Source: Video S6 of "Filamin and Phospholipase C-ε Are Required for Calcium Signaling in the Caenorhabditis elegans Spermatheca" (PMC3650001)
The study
The authors film calcium in the spermatheca of living, anaesthetised C. elegans. The spermatheca is a contractile tube that stores sperm; oocytes enter it, are fertilized, and normally leave through the spermatheca-uterine (sp-ut) valve. They test the roles of filamin (FLN-1, an actin-binding scaffold), phospholipase C-ε (PLC-1, which makes the messenger IP3) and other genes.

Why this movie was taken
It shows a fln-1(tm545); plc-1(rx1) double mutant, for comparison with each single mutant and with wild type. The calcium sensor GCaMP3 is expressed from the fln-1 promoter (brighter when calcium rises). Single panel, wide-field epifluorescence, one focal plane through the approximate middle of the spermatheca, shown with a colour lookup table in which cool colours mean low intensity. Acquired at 1 frame per second; clock in minutes:seconds, running to about 33 min and starting 30 s before an oocyte enters from the right. Playback is 20 times real time. Field 100 × 50 µm.

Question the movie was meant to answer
When both genes are mutated, does calcium in the spermatheca change over time, when and where, and how do the oocyte and the spermatheca behave?

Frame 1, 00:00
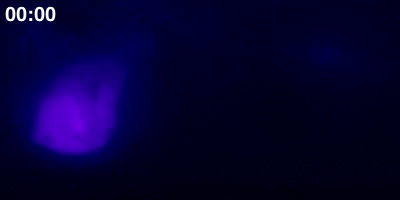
The spermatheca is a tube of contractile epithelial cells with a sperm-filled lumen. An oocyte, pushed in by the gonadal sheath, stretches these cells, is fertilized, and normally leaves through the sp-ut valve into the uterus. Other work shows that in the wild type, entry sets off calcium transients. PLC-1 makes IP3, which opens IP3 receptors on the ER, and the released calcium promotes actomyosin contraction that expels the embryo. Filamin crosslinks actin and could help the cells bear load or sense stretch. Removing both proteins asks whether any calcium signalling still follows filling when IP3 production by PLC-1 is lost, and whether the tube can still empty.

At this moment, 30 s before entry, the spermatheca is unoccupied and probably at rest: its cells form a compact, folded mass about 20–25 µm across, with no oocyte distending it. GCaMP3 is dim throughout, as expected for low calcium. It is somewhat brighter through the middle of the mass and fainter at one end, but overlapping folds and out-of-focus cells could produce this without any calcium difference. The oocyte carries no visible sensor, so it should appear only as a dark body stretching the wall. One frame cannot show whether calcium is fluctuating; this is the baseline.

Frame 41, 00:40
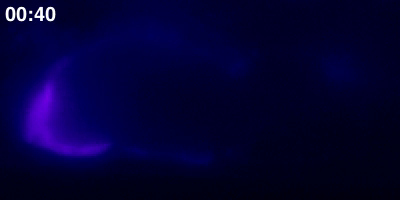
The oocyte starts to enter between 00:32 and 00:36, and by 00:40 the spermatheca has gone from a compact folded sac to a stretched bag around it. Until then the cells hold steady dim GCaMP3, with only small shape changes and a slight bulge toward the incoming oocyte just before entry. The brighter middle also persists without pulsing, which favours overlapping folds over a calcium hot spot.

By 00:40 the unlabelled oocyte fills a dark space, and its leading end has unfolded the wall into a crescent opposite the entrance, while the side walls are thin, faint lines reaching back about 50 µm. The push probably comes from sheath contraction, so rapid filling occurs without either protein. The crescent is about as bright as the resting tissue, so stretch has not yet evoked an obvious calcium rise. The dim sides need not mean lower calcium, because thinned cells put less sensor in the light path. A delayed response remains possible.

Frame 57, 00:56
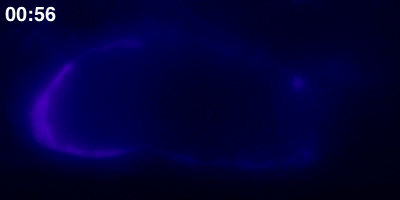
The spermatheca finishes enclosing the oocyte by about 00:52, some 20 s after entry began. The wall's trailing edges advance along the oocyte, from about 50 µm to just over 70 µm behind the leading end, while that end barely moves. This suggests that the sheath pulls the distal spermatheca over the oocyte as well as pushing the oocyte in; in the wild type, other work describes the sheath doing both (PMC7340503).

By 00:52 the edges have nearly stopped and two small GCaMP3 spots mark them, probably the distal neck cut in cross-section. They persist at 00:56 and lie somewhat closer together than the edges did at 00:40, with faint signal between them, so the neck is probably narrowing behind the oocyte, though full closure is not shown. Their modest brightening could be a local calcium rise, or cells bunching and coming into focus.

The leading crescent thins and dims as its cells spread, consistent with sensor dilution. No calcium wave follows filling so far.

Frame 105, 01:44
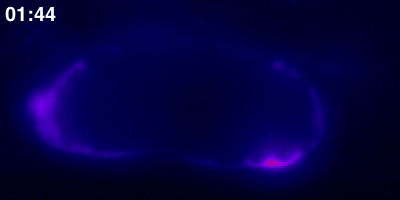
Individual spermathecal cells now begin to raise calcium within seconds of filling, so the double mutant is not silent. A patch of side wall, valve-ward of the middle, brightens from about 01:00, peaks at 01:04 at roughly twice its resting signal and is gone by 01:16. As it goes, a short stretch of wall near the distal neck, probably one cell, comes up at 01:12, peaks briefly at 01:16, sags to about 01:24, then climbs strongly from 01:28 to 01:44. The last climb occurs with little change in the patch's shape, so calcium explains it better than bunching or refocusing. Its neighbours stay dim, so the signal does not spread as a wave. Without PLC-1, the calcium could come from another phospholipase C feeding IP3 receptors, or from influx.

The valve-end cells brighten by only about a third, in one step at 01:16 that then holds. In the study's wild-type and fln-1 movies the valve end flashes to about three times its signal or more just after filling. That early valve pulse is therefore nearly absent here, though each movie shows one animal.

The two neck spots merge into a continuous arc by 01:28, supporting closure behind the oocyte, which stays inside.

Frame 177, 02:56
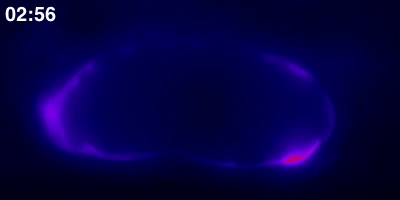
The double mutant's calcium response stays local, and the spermatheca does not expel its oocyte. The wall cell near the distal neck holds and slowly raises its GCaMP3 signal for the whole 72 s, without oscillating. Its bright zone becomes more compact and shifts a few micrometres toward the neck relative to the sac, so the cell may be shortening there, though a change in focus could look similar.

Across the lumen, a small wall patch behaves differently: from about 02:00 it brightens and fades repeatedly, roughly every 12 s, with peaks near 02:04, 02:16, 02:28 and 02:40 and shallower swings afterwards. It stays in place while it flickers and the facing cell does not flicker with it, so a fast local calcium oscillation is likely, although body movement cannot be fully excluded. A cell beside the valve-end crescent brightens at 02:20, peaks at 02:24 and partly fades by 02:44. These cells act at different times, with no wave linking them.

Both ends drift about 3 µm distally while the occupied length stays near 75 µm, so the organ moves as a unit rather than squeezing. The valve-end cells stay moderately bright, but their point becomes rounder, with no sign of the valve opening.

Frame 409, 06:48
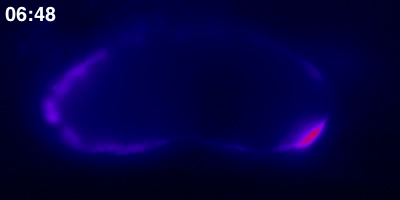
The double mutant holds its oocyte for nearly four more minutes without a coordinated calcium response. The wall cell near the distal neck keeps its high GCaMP3 signal throughout, with no pulsing at this sampling. Its bright zone slides farther around the distal curve, mostly by 04:12, so the cell may be shortening or the wall turning through the focal plane. Sustained high calcium in one cell probably cannot generate organ-wide expulsive force. The patch across the lumen, which I called a possible second response, weakens and shortens; the thin neck arc also fades, which need not mean reopening.

At the valve end, the diffuse point dims by 04:12, then a distinct spot about 3 µm wide appears by 04:52, peaks near 05:32 and stretches along the wall by 06:48. It may be a weak response in cells next to the valve, but sharper neighbouring walls suggest refocusing contributes. The sac bends slightly yet stays about 71–73 µm long, so the oocyte makes no visible progress through the valve.

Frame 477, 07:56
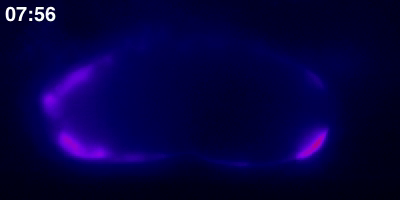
A wall cell, or perhaps two adjoining cells, beside the valve end now raises calcium abruptly, about seven minutes after filling. A stretch of wall about 12 µm long stays dim until 07:44, then its GCaMP3 signal climbs sharply by 07:56 with almost no change in position or outline, so calcium explains it better than refocusing. The next cell along the same wall stays dim, so the signal stops near a cell border. The opposite valve-end wall and the valve-side spot brighten modestly too, perhaps from weaker calcium rises, though scattered light or small movements could contribute.

Valve-side cells can therefore still mount a strong response without PLC-1 or filamin, by a route not revealed here. The cell near the distal neck keeps its signal, slightly reduced, so calcium is now high at both ends but without a visible wave between them.

The lower wall bows outward early on, and the valve end later becomes more pointed, but the sac stays about 72 µm long: no expulsion yet.

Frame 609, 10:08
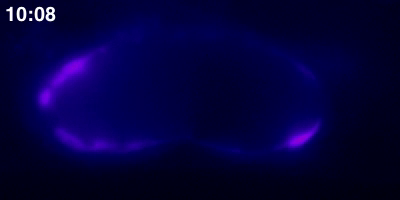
The valve-side cells now fire a series of calcium transients, while the cell near the distal neck keeps a sustained signal. The wall that rose by 07:56 is back near rest by 08:12, with its outline unchanged, so that response was a transient. It fires again more strongly, peaking at 08:48, and the wall across the oocyte follows about 4 s later. Both then peak strongly at 09:16 to 09:20, when the facing wall becomes the brightest part of the organ, and again at 09:56 to 10:00; by 10:08 that last event is fading.

The transients are about 30 to 50 s apart and roughly 10 to 15 s wide at half height, and one wall tends to lead its partner by a few seconds. A signal passing between neighbouring cells around the valve end could explain this order, and so could cells that reach threshold at different times. Release and clearance evidently still cycle without PLC-1 and filamin, perhaps through other IP3 sources or influx.

The distal cell does not join these peaks and only slowly weakens, so calcium is not coordinated along the organ. The transients produce no visible expulsion: the sac remains just over 70 µm long, with the oocyte inside.

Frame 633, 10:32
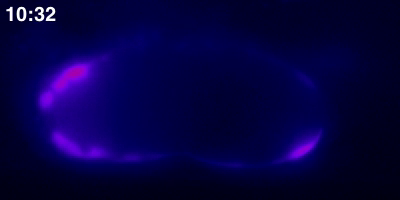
The valve-side cells finish one calcium transient and start another, again on both sides of the oocyte, while the distal end does not join in. Signal left at 10:08 is the tail of the event that peaked at 10:00, and it settles by 10:16. From about 10:20 both valve-side walls brighten again, and by 10:32 one of them is the strongest signal in the organ. Their places and outlines barely change, so calcium explains this better than refocusing. The climb is gradual and its level at 10:32 is still below the 09:20 and 10:00 peaks.

The facing wall rises more modestly over the same seconds, and a haze grows across the lumen between them. Out-of-focus cells around this end may also be responding, although scattered light would add to both. Local coupling through gap junctions, or shared stretch, could link these cells without PLC-1.

The distal cell stays nearly steady. The bright patch looks slightly more compact, a hint of shortening, but the sac remains just over 70 µm long and the oocyte stays inside.

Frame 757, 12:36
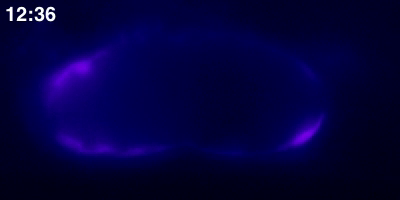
The valve-side cells now fire together repeatedly, which makes them look like a local calcium oscillator rather than isolated responders. The rise under way at 10:32 crests weakly by 10:36, then a much stronger paired transient peaks at 10:56 and is mostly gone by 11:12. Smaller paired rises follow near 11:24, from 11:56 to 12:08 and at 12:28, and both walls are low again by 12:36. Successive rises come roughly 10 to 40 s apart and vary severalfold in size. Both walls keep their outlines while brightening, so calcium explains this well, and the repeated pairing supports local coupling, though a shared trigger such as stretch would also fit. These cycles of release and clearance do not need PLC-1 or filamin.

The distal end does not follow the 10:56 peak. Its bright cell, the neck arc and the wall facing it dim together by 11:32 and recover together from 11:48. Total light from that end falls and returns too, and the wall holds its place during the recovery, so a shared calcium change is at least as likely as refocusing. It does not match the valve-side rhythm.

The small valve-end spot fades between 11:52 and 12:00 with no matching movement of the walls, so it may be losing calcium rather than only leaving focus. The oocyte stays inside.

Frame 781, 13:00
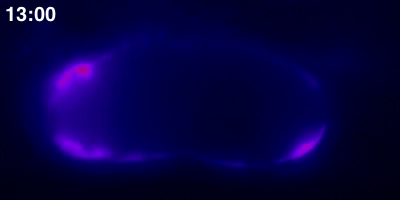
The valve-side cells begin another paired calcium rise about half a minute after the 12:28 event, which fits their fast, uneven rhythm. Both facing walls stay near their resting GCaMP3 level until 12:48, then brighten together from 12:52 and reach a moderate level by 13:00. Their shapes and positions barely change during the climb, and the haze between them grows too, so more cells around this end may be responding out of focus. Farther along one wall, the next patch stays dim, which suggests that the response fades at a cell border rather than travelling as a wave.

The distal cell brightens at 12:40, just after a momentary sideways jerk of the sac of about 2 µm at the distal end, so refocusing is likely. It then stays nearly level while the valve side rises, which weakens the case for organ-wide coordination. The jerk precedes the rise by about 12 s; a mechanical trigger is possible, but the existing rhythm is enough to explain the timing. The sac remains just over 70 µm long, with the oocyte retained.

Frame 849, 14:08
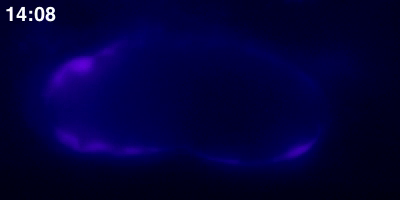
The valve-side oscillator ends one transient and produces weaker ones, while the distal end abruptly loses much of its long-lasting signal. The paired rise peaks at 13:00 and both facing walls are near rest by 13:12. A barely visible rise follows near 13:24, then a modest paired one builds from about 13:44, peaks at 13:52 to 13:56 and is gone by 14:04. Intervals thus stay near half a minute while the amplitude varies, perhaps because stores had only partly refilled or fewer cells joined in.

The distal cell dips briefly near 13:28, recovers to 13:40, then loses half its signal by 13:48 and stays low to 14:08. The neck arc and the facing distal wall dim in the same seconds, the walls do not shift, and total light from that end also falls. A shared fall in calcium in the distal cells is therefore more likely than a sideways movement or simple blur, although some movement in depth cannot be excluded. This fall comes as the valve-side cells are rising, which again argues against organ-wide coordination.

The sac stays just over 70 µm long, with the oocyte retained.

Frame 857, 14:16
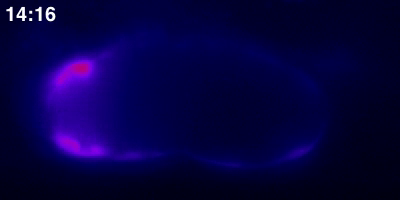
The valve-side cells fire another strong, paired calcium transient. GCaMP3 on the two facing walls edges up by 14:12 and then climbs steeply by 14:16, with neither side clearly leading at this sampling. A slow start followed by a steep climb would fit regenerative release, in which calcium promotes further release from the ER, but influx could look similar. The sac shifts by less than 1 µm and the bright patches keep their outlines, so calcium explains the rise. The haze between the walls grows too, again consistent with out-of-focus cells joining in.

This rise starts only about 20 s after the modest 13:56 peak, within the spread of intervals seen so far. Large and small transients follow one another without a fixed period, so the cells probably share a loose local rhythm in which each cycle recruits a different amount of release.

The next patches along both walls stay dim, and the distal cell fades further, so the response remains local. The oocyte stays inside a sac still just over 70 µm long.

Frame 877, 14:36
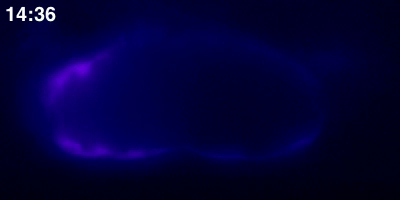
The valve-side cells finish this calcium transient quickly, and clearance is almost as fast as the rise. GCaMP3 peaks on both facing walls near 14:20, then loses most of the extra signal by 14:28, leaving a slower tail to 14:36; the whole event is about 10 s wide at half height. The haze between the walls fades with them, as expected if it came from nearby responding cells or their scattered light. Pumping into the ER and out of the cell probably drives the fall, so calcium removal evidently works without PLC-1 and filamin.

The two sides peak together and fall to half within about a second of each other, less than the time between compared moments. They therefore end this response essentially together, unlike the 08:48 event, when the second wall outlasted the first by several seconds.

The distal cell shows no matching peak and keeps fading. The distal end then shifts by less than 1 µm between 14:32 and 14:36, too little to read as a delayed contraction. The oocyte remains inside.

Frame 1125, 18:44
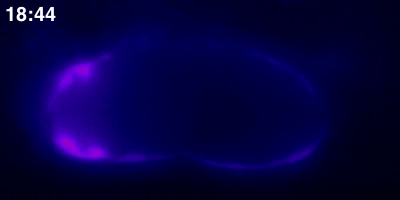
The valve-side cells keep firing together through these four minutes, again without expulsion. Paired transients peak at about 15:00 to 15:04 and 15:28, weaker ones at 16:12, 17:00 to 17:08, 17:32 and 18:16, and by 18:44 both facing walls are climbing steeply into another. Rises come roughly 25 to 55 s apart and mostly shrink after 15:04 before this new strong one, so the oscillator weakens and recovers rather than running down steadily. As before, one wall often leads its partner by a few seconds.

The haze across the lumen at 18:44 ends at a fairly sharp edge, level with where the bright patches on both walls stop. This favours a ring of responding cells around the valve end, some out of focus, over scattered light. The dim next cell on one wall again suggests a limit at a cell border.

The distal end only flickers at a low level, and its small rises do not track the valve-side peaks. The valve end lengthens briefly near 16:40 and recovers by 17:20, between transients, so it is probably a passing deformation or tilt. The oocyte stays in a sac about 70 µm long.

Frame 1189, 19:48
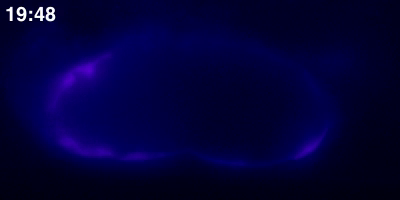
The valve-side cells complete their strongest transient of the movie, then follow it with two weaker paired rises. Both facing walls peak at 18:48, at roughly four times their resting signal, and the haze between them peaks with them. By 18:52 one wall has lost nearly half of its extra signal while its partner still holds most; by 18:56 both have lost over two thirds, and they are near rest by 19:04. Their half-falls differ by only about 2 s, so the cells end the response almost together, with one slightly ahead.

Both walls then brighten together at 19:16 and, more weakly, at 19:36 to 19:40, with a dip between and low signal by 19:48. Their outlines hold, favouring calcium over refocusing. Rises 20 to 30 s apart match the faster end of this oscillator's range, perhaps small releases from partly refilled stores.

The distal cell does not share the 18:48 peak. It is dim at the 19:16 rise, then becomes slightly brighter and more compact toward the neck by 19:48; shortening, a small calcium rise or tilt could each contribute. The sac stays about 70 to 71 µm long, with the oocyte retained.

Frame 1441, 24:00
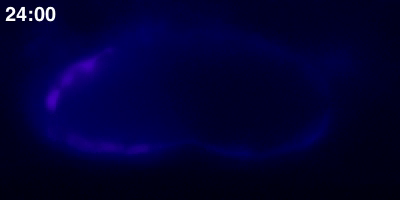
Two separate parts of the spermatheca now raise their signal for minutes, while the fast valve-side transients stop. A compact spot at the valve end comes up between 19:56 and 20:04, and the distal end follows between 20:08 and 20:16. The distal patch roughly doubles within those 8 s, and the neck arc and facing wall brighten with it. The walls do not shift and the total light from each region rises, so calcium explains both better than refocusing, although movement in depth cannot be fully excluded.

The distal signal stays high to about 21:50, declines over the next minute and a half while its edge stays sharp, then drops from about 23:24 to 23:32 and is nearly lost by 24:00. The spot weakens gradually from about 22:00. In the study's plc-1 single mutant a block at the valve end also brightens for minutes at a time, so the spot may be part of the sp-ut valve.

The facing valve-side walls stay level throughout, with no transient like those before 19:40. The two minutes-long rises start within 20 s of each other, but nothing visible travels between the ends. The sac remains about 71 µm long, with the oocyte retained.

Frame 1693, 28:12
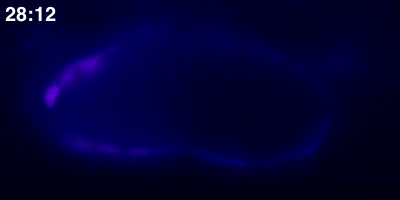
The valve-side cells can still respond together more than 24 minutes after filling, but now weakly, slowly and only once in four minutes. GCaMP3 on both facing walls rises by about a third between 24:48 and 24:56, holds a plateau until about 25:24 and is back down by 25:40. The sac does not move at the onset and both sides rise together, so a paired calcium rise is likely. Its plateau of roughly half a minute is longer than the sharp transients before 19:40, so release is probably smaller and removal or shut-off slower. Otherwise these walls stay level, so the fast oscillator is not running.

The compact spot at the valve end behaves differently. It fades gradually, is very faint by 26:00, and returns between 27:48 and 28:00 while the walls beside it hold their place and signal. Total light from that end rises as well, so a separate minutes-long calcium rise in a valve-end cell is more likely than refocusing.

The distal end shows no further prolonged rise, and its wall remains dim and blurred. The sac stays about 71 µm long, with the oocyte retained.

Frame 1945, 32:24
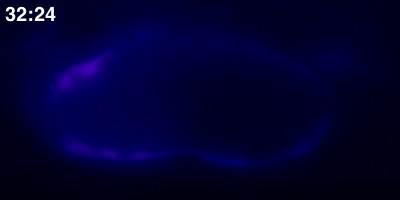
The double mutant still holds its oocyte about 31 minutes after filling, while a small area at the valve end loses its signal. This compact GCaMP3 spot stays bright to about 30:04, falls over some 20 s and is almost gone by 30:24, about two and a half minutes after it appeared. It does not return. The wall patches next to it and across the lumen keep the same brightness, shape and place, a faint, thin outline remains where the spot was, and total light from that end falls. A fall in calcium in one cell, or part of one, therefore explains this best, although a very local movement out of focus could look similar.

The facing valve-side walls stay level throughout, with no paired transient. The distal cell stays dim. The sac remains about 71 µm long, so calcium signalling has persisted without both proteins, but only locally, and the tube has not emptied.

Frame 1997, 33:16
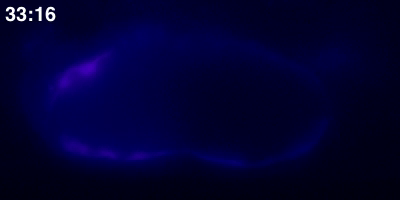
The spermatheca stays quiet for this last 52 s and still holds its oocyte about 32 minutes after filling. GCaMP3 on the facing valve-side walls stays level, with their patches unchanged in outline. These cells have shown only one weak, slow rise, near 25:00, since their last fast transients before 19:40, when rises came about every half minute, so the fast oscillator has probably stopped. Side-wall brightness elsewhere has hardly fallen, so bleaching does not explain the silence. The small valve-end spot does not return, and the distal end stays dim. The sac stays about 71 µm long, with no sign of the oocyte moving through the valve.

Across the movie, the double mutant's cells do raise calcium: minutes-long rises near the distal neck and in a spot at the valve end, and brief paired transients in the walls near the valve. What is missing is a wave linking the two ends and any expulsion. Other work finds that without filamin spermathecal actin bundles are not maintained and the valve stays loose and open (PMC6473838). Poor force transmission together with weak coordination is therefore a likelier cause of retention than a tightly shut valve, but this movie alone cannot separate them.

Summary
The spermatheca is a contractile epithelial tube. An entering oocyte stretches its cells, and calcium normally promotes the actomyosin contraction that expels the embryo. In this double mutant, the compact, dim sac (00:00) is filled between about 00:32 and 00:52, so entry works without filamin or PLC-1. No calcium wave follows, and the valve end brightens only slightly (01:16). A wall patch flares briefly (01:04), then a cell near the distal neck raises calcium and keeps it high for minutes; the distal signal drops at about 13:44, and a second prolonged rise runs from about 20:12 to 23:30. A wall patch facing that cell flickers about every 12 s from 02:00. From 07:56 to 19:40 the valve-side walls fire over twenty transients, mostly paired across the oocyte, each about 10 to 15 s wide and typically some 30 s apart (strongest at 09:20, 10:56, 14:20 and 18:48). After that only one weak, slow paired rise appears (about 24:52 to 25:28), while a spot at the valve end switches on for minutes at a time (20:04, 28:00). The sac stays just over 70 µm long and the oocyte is still inside at 33:16.

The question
Yes, calcium changes, but locally and without organ-wide coordination. The distal end signals for minutes (06:48, 21:00), while valve-side walls give brief paired transients between about 8 and 20 min, then fall nearly silent. I saw no wave joining the ends. The oocyte enters and is retained throughout; the sac bends and shifts slightly but does not visibly squeeze it out, and no passage through the valve is seen (33:16).

The movie answers this clearly for retention, timing and place, but one focal plane misses cells. In the study's other movies, one animal each and perhaps displayed differently, the wild type flashes at the valve, pulses repeatedly at the distal end and empties by 10 min; fln-1 also has the early valve pulse and oscillates in the middle of the bag late on, about every 28 s; plc-1 shows minutes-long valve-end rises with a quiet bag. The double mutant therefore retains the oocyte like both single mutants, lacks a strong early valve pulse, and still oscillates without PLC-1. The cause of retention cannot be settled here.

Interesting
1. Facing valve-side walls fire together (09:20, 10:56, 14:20, 18:48), with a haze between them. A coupled ring of cells, or shared stretch, could explain this. Pairing is fairly certain, the ring less so. Fast volumetric imaging, with innexin knockdown to reduce gap-junction coupling, would test it.

2. Calcium has different kinetics within one organ: minutes at the distal neck and in the valve-end spot, 10 to 15 s in the walls near the valve. Release, influx or removal may differ between cells. I am moderately sure: these regions change brightness without shifting, but movement in depth is not excluded. A ratiometric sensor with a calcium-independent reference would check this; perturbing ITR-1 (the IP3 receptor), SERCA or influx channels in each region could then identify the cause.

3. One valve-side wall usually leads its partner by about 0 to 5 s, most clearly in the early events (08:48, then 08:52 across the oocyte). It may act as a local pacemaker, or the walls may reach threshold separately. This is moderately sure, because the lag is near the 4 s sampling used. Single-cell traces at full frame rate, across several animals, would show whether the order recurs.

